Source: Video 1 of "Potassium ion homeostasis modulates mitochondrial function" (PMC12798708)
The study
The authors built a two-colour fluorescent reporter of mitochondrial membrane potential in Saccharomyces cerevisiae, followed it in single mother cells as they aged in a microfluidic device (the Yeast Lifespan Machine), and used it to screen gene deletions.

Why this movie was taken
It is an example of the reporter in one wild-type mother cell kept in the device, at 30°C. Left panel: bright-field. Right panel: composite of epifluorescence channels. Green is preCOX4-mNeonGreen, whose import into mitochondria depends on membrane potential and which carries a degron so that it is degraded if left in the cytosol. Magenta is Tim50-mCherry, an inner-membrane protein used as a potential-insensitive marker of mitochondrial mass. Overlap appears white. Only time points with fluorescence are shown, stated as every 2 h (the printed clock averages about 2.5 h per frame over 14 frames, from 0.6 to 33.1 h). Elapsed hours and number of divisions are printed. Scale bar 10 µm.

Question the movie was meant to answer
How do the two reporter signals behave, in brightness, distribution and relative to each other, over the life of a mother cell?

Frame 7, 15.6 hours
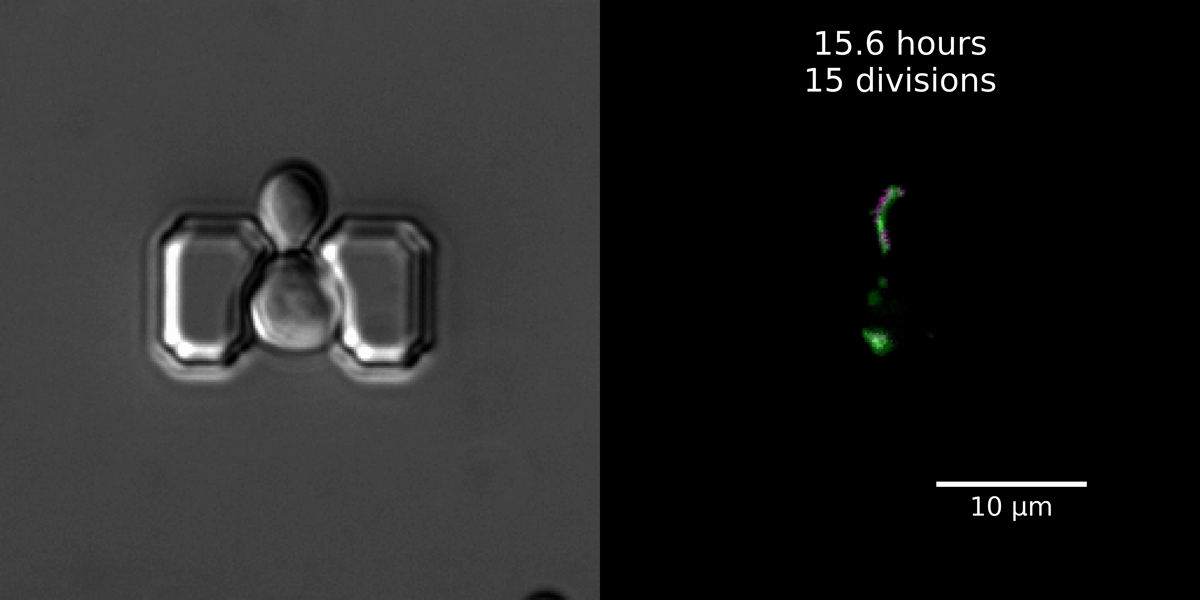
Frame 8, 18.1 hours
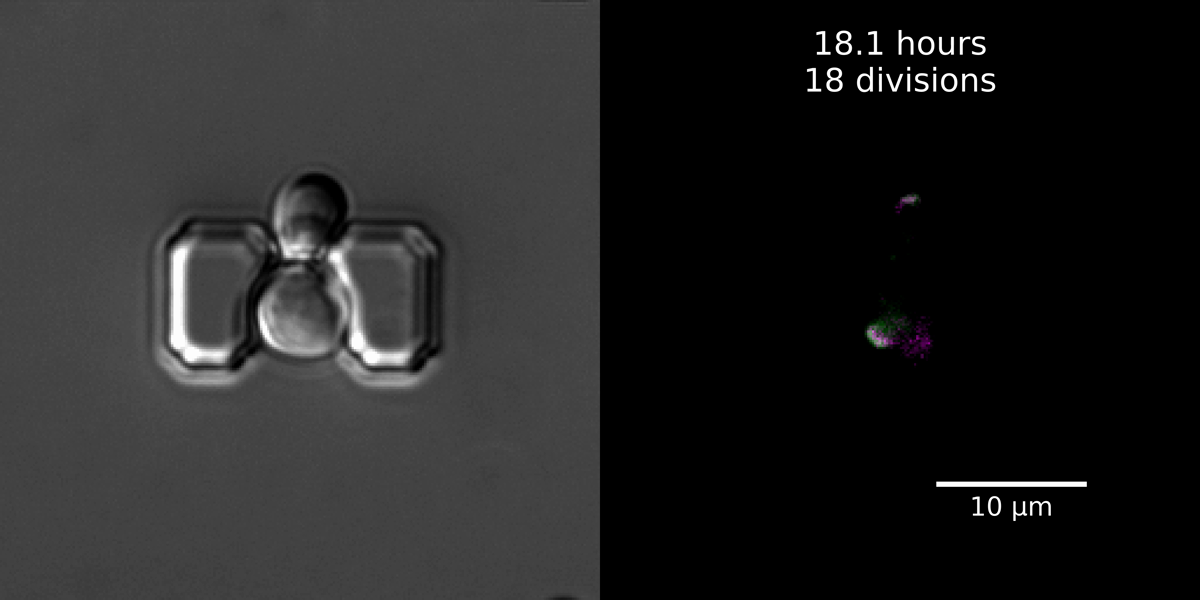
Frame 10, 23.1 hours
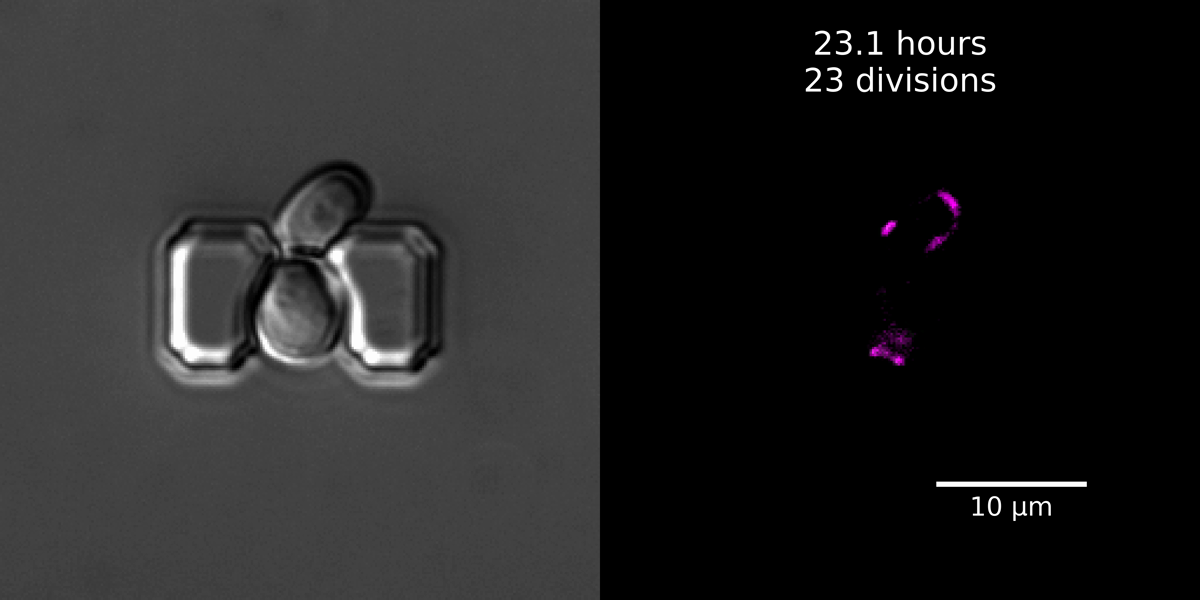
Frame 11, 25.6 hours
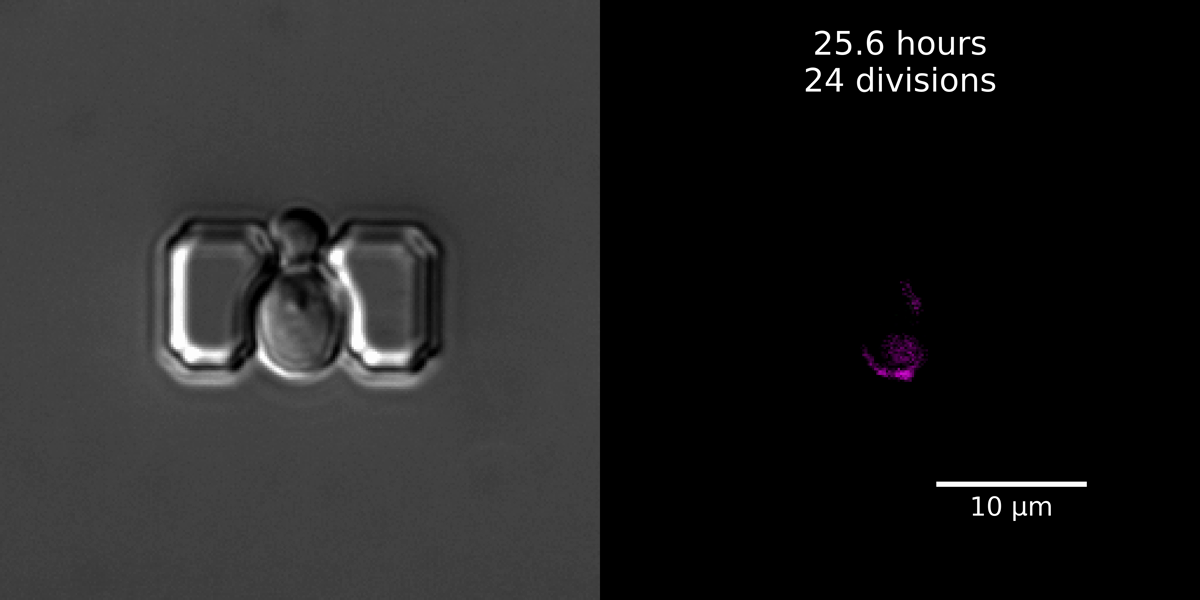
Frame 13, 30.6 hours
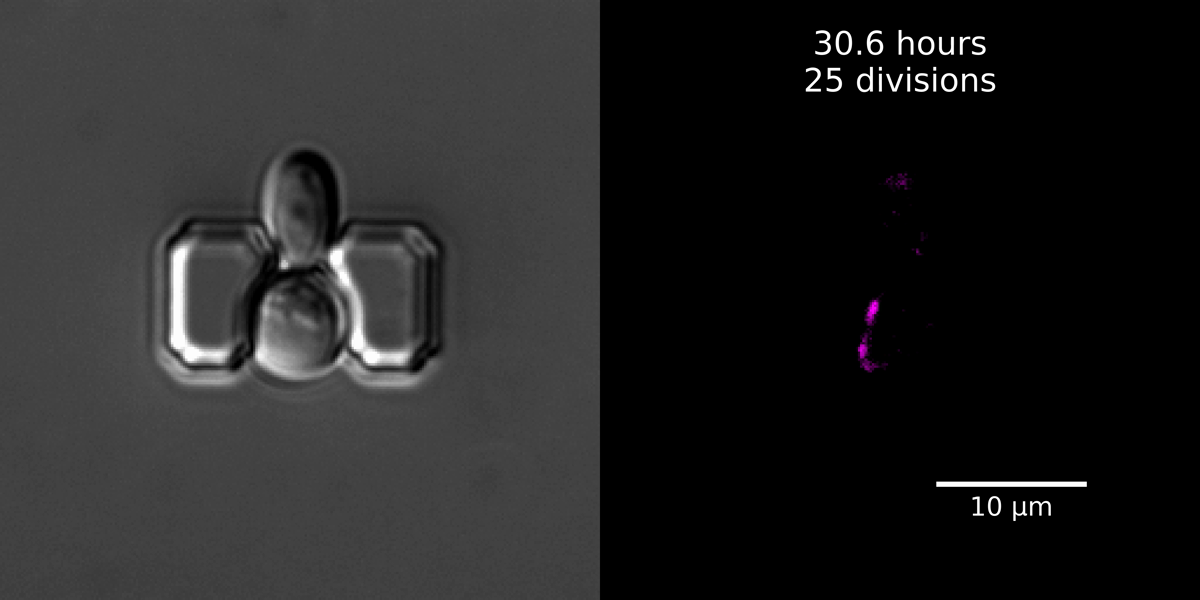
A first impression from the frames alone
Imported preCOX4-mNeonGreen falls almost stepwise and does not recover, hours before division slows. Seen: the mNeonGreen-to-Tim50 balance favours mNeonGreen at 15.6 h, reverses at 18.1 h, is a remnant at 20.6 h and is near zero at 23.1 h, with no recovery. The mother still completes three divisions per interval up to 20.6 h; clear slowing comes by 25.6 h. Earlier fluctuations showed no steady decline. Known: preCOX4 import depends on potential and unimported precursor is degraded. Inference: a threshold-like entry into a low-import state is more likely than gradual wear, and it is upstream of, or independent of, the cycle slowdown. If import stopped abruptly near 15.6-18.1 h, about six rounds of growth and inheritance might dilute the old pool enough to give this curve, so the true onset could be earlier and sharper than the signal suggests.

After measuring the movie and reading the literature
Mitochondrial import signal fades before yeast divisions slow
In the one ageing yeast mother cell filmed, a fluorescent protein that needs charged mitochondria to enter them held steady for about half of the movie, then faded to near nothing over three to four frames before divisions clearly slowed, but the movie cannot tell a sudden switch from a slower loss.

The decisive tests, a potential dye in the same mothers, the reporter's half-life and many aligned cells, could not be run. The film holds one cell (1 of 1), so nothing here extends beyond it.

In that cell the loss is real. The ratio of imported green reporter to the Tim50 mass marker shows no decline through frame 7, then falls from 3.33 to 0.75, 0.27, 0.086 and 0.041 in successive frames and does not recover. The attached bud or daughter is low too by frame 10. Removing saturated pixels leaves the flat early phase and the onset near frame 7.

'Almost stepwise' is not established. As displayed, the drops are similar in log terms (-2.15, -1.49, -1.64, -1.06), and a plateau then exponential fall fits better than a step. But the advantage shrinks to a few AICc units if 15-30 grey levels were clipped from the background, so neither shape is proven. The colour reversal at frame 8 is mostly mCherry returning from a low frame 7; green fell 27% there and had been falling since frame 5.

Timing carries a warning. By eye, Fig. 1B's old cell is movie frame 9, yet the figure says 17.4 h and 18 divisions and the movie 20.6 h and 21. The figure fits 2.1 h per frame, near the stated 2 h, so the movie's clock is probably stretched. The fall precedes clear slowing on printed counts; the figure's clock would lengthen the lead. Order does not show cause.

The likeliest biology is low net import followed by dilution among mother and buds. The displayed fall, x0.63 per division, is roughly what dilution would give, but the slope varies from 1.59 to 0.93 log2 per frame with the assumed black level, so some import may continue. Dilution also blurs the underlying change. TMRM falls from the first divisions while this reporter lags (Fig. S2B), so a sudden loss of potential is not favoured. In its favour, this cell's flat first half differs from the smoothly falling WT mean (Fig. 2C), which could blur single-cell switches.

The decline itself is already in the paper: Figs 1C-D, 2C and S1 plot it in thousands of cells, with green driving it. Reviewers raised biphasic kinetics and dilution; the authors dropped the wording and did not test the cause of the differential loss. What remains is a question for their raw trajectories: do single mothers switch abruptly when each is aligned to its own drop?

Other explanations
Shape and cause overlap, so these do not sum to 1.
1. Gradual loss of potential, with a lagging reporter that fades late. FOR: TMRM in Fig. S2B. AGAINST: a lifelong exponential fits worst as displayed; saturation does not hide an early ratio decline, because unsaturated pixels also show none. About 45%.
2. Abrupt import shutdown near frame 7, then dilution. FOR: robust onset; near-step not excluded with a raised black level. AGAINST: TMRM population data; one cell, one sample per ~2 h. About 20%.
3. mtDNA loss (petite-like event). FOR: no recovery; the object above the mother is low too at frame 10. AGAINST: no mtDNA marker; authors say every cell declines. About 15%; can coexist with 1 or 2.
4. Bleaching. AGAINST: green declines with bud scars in cells imaged once; mCherry persists. Not tested in this film. Under 5%.
5. Reduced reporter synthesis. AGAINST: bulk TPI1 RNA unchanged at 24 h. Single-cell synthesis untested. About 10%.
6. Focus. Likely inflates the frame 7-8 step (low mCherry at frame 7), but omitting frame 7 leaves the onset. Under 5% for the loss itself.

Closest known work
Nearest, opened: PMC12798708 (source). Same cell, same green-driven loss well before death in about 12,000 cells. Left as new: only the late onset in this one cell, the unproven sharpness, and the label mismatch.
PMC9444243 (DetecDiv, passages opened): abrupt cell-cycle slowdown aligned to senescence entry, petite cells named as a fate; no potential trajectory in the passages read.
PMC8926401 (Tom70, passages opened): loss of potential, mtDNA and mitochondrial proteins in aged cells; young v old, not single-cell timing.
PMC13263124 (passages opened): Tom70 overexpression preserves potential in ageing; no timing against division slowing in passages read.
Not opened: Hughes & Gottschling 2012, cited by the source as agreeing (PMC id tried, not available); Fehrmann et al. 2013, cited as contrasting, whose title says entry into senescence is sharp and unrelated to loss of potential (not found); PMC7437498.

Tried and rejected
Lifelong exponential: rejected as displayed. Instant step: worse as displayed, but nearly as good if 15-30 grey levels were clipped, so not firmly rejected. Early decline hidden by saturation: tested with unsaturated pixels, not found. Drift: only frame 7 displaced (4.6, 6.8 px), corrected. Bleaching and promoter loss: judged from authors' data, not from this film. Import rate: not calculable with clipped display and variable focus. Fig. 1B to frame 9 match: by eye, no figure file in the sandbox. Ten literature searches found no paper timing a preCOX4 drop against slowing; the searchable set is limited.

